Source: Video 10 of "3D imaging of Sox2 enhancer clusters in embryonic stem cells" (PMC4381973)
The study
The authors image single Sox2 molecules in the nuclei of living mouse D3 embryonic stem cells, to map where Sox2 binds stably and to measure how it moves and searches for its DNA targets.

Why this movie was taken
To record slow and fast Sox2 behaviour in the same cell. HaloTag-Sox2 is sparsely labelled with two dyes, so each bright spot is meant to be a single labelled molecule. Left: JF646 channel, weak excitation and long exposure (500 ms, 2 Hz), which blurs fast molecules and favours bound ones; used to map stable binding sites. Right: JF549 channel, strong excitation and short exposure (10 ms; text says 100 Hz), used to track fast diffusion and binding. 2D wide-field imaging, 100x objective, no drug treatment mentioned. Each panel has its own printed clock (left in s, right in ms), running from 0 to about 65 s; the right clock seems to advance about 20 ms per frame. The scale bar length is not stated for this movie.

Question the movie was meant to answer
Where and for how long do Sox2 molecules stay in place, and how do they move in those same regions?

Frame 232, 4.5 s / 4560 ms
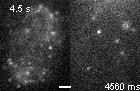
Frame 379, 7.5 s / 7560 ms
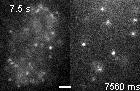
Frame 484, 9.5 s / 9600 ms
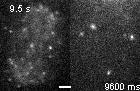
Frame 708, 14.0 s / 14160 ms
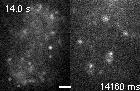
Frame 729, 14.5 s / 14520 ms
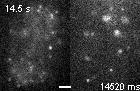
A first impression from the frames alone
One site steps up, then down: possibly a second Sox2 joining a site that stays occupied for 65 s. Seen: the site is modest at 0 and 1.5 s, bright by 3.0-3.5 s, bright until 21.0 s, dimmer at 21.5 s, and still visible at nearly the same place at 64.5 s. The notes treated the rise and fall separately. Together they look like one extra molecule added for about 18 s to a place that already held a signal. Inference: two Sox2 molecules may bind within one diffraction-limited spot (clustered motifs or an enhancer), with the underlying site refilled or unusually stable. A focus change or a dye with two brightness states could mimic this.

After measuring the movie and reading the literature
Bright Sox2 spot may be two overlapping molecules
One glowing Sox2 spot in a living stem-cell nucleus brightens at 3 seconds and loses about half its light in one exposure at 21.5 seconds; the loss fits one of two overlapping labelled molecules going dark or leaving, but the rise is only about half the size of the fall, so the story of one extra molecule coming and going is not supported.

The first reader proposed that one extra Sox2 joined an occupied site at 3 s and left at 21.5 s. The test named for that idea, equal steps, came out against it. The rise is 56±8 grey levels and the fall 120±6, and the starting level (137) is well above the final one (85-93). The test is a fair one, since isolated spots in the same panel that come and go from background give matching steps, for example 77/75 and 50/51.

What is seen is narrower. At 1 of 70 candidate sites, in one cell, the spot is brightest from 3 to 21 s, then loses 107 grey levels in a single 0.5-s exposure and stays steady to the end. It has the largest drop and the highest long-lived level in the panel. Spot width is constant and seven reference spots do not fall with it, so a focus or field-wide change is unlikely.

The fall fits one of two overlapping labelled molecules being lost, because the bright level is about twice the remaining one. I put that at about 70%. Three results weaken it. The drop is larger than 97% of clean single steps, whose median is 70. Occupied spots elsewhere change brightness up to 2.2-fold, so one dye in two states, or local axial motion, is not excluded. The centroid moves about 0.3 px at the fall, but reference spots scatter by 0.1-0.2 px, so position does not decide. The earlier rise carries little weight: 14 of 42 other changes between occupied levels are about as large.

A shared enhancer is not required. About one chance overlap is expected among arrivals in a panel this crowded, and up to four of 70 sites show stacked levels. Persistence for 65 s is shared with other spots. It exceeds the mean dwell times in the paper, but continuous binding, refilling and attachment to something other than chromatin were not separated. Bleaching and unbinding look alike here. No other movie tested it: two were opened, and Video 7 proved too dense.

The paper does not report the event. Figure 5-figure supplement 1 appears to show this cell, without traces. Counting factor molecules by brightness steps is established for yeast Mig1. What remains new is one unreplicated trace; co-binding at one regulatory element is possible, at about 6%, and untested.

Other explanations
(1) One extra molecule arriving at 3 s and the same one leaving at 21.5 s: predicts equal steps and equal levels before and after; both fail. Only survives if early focus or blur distorted the levels; about 12%, counted within the pair explanation. (2) One dye with two brightness states: predicts no centroid shift. The shift at the drop is (+0.13,+0.28)±0.08 px, but 7 references scatter by (0.17,0.11) px, so undecided; occupied spots elsewhere change up to 2.2-fold, which supports this rival; about 22%. (3) Focus or stage change: references do not jump and width is constant; about 3% for the drop. For the rise, local axial drift is open: BL went from 109 to 135-146 and R32 from about 100 to 150, and the first seconds show falling background and common y motion. (4) Hop: a spot of amplitude 117 appears 8.6 px away at 22.0 s, one exposure after the drop. Noticed post hoc, while several other spots also appear at 21-24 s; coincidence preferred, remaining few per cent.

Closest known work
Nearest opened on method and idea: PMC5602325, yeast Mig1-GFP foci of 6-9 molecules (glucose-depleted condition) counted from stepwise photobleaching; same reasoning from brightness steps to copy number at a transcription-factor focus, different factor, organism and cluster size. PMC4381973 (opened): Sox2 stable sites cluster and receive repeated arrivals; mean dwell 6.9 s, about 12 s in earlier work; no simultaneous occupancy of one spot. PMC6150617 (opened): summary of the Mig1 work with turnover at nuclear foci. PMC11042322 and PMC7089971: abstracts only. PMC4040518: tried, not in the open collection. Left as new: only a single unreplicated trace of a probable overlap at one mammalian Sox2 spot.

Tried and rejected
Saturation, repeated frames, focus and field-wide brightness as the cause of the drop. Centroid shift as proof of two molecules: reference scatter too large. Excess JF549 visits at the site: 78th percentile, not enriched, one frame in six sampled. 65-s persistence as special: BL, R32 and L31 also persist. Video 7 as clean control: too dense. Positive controls for the step finder: onset at (44.5,53.9), about 0 to 117 at exposure 44, loss at (50,56) at exposure 54, matched on/off pairs.

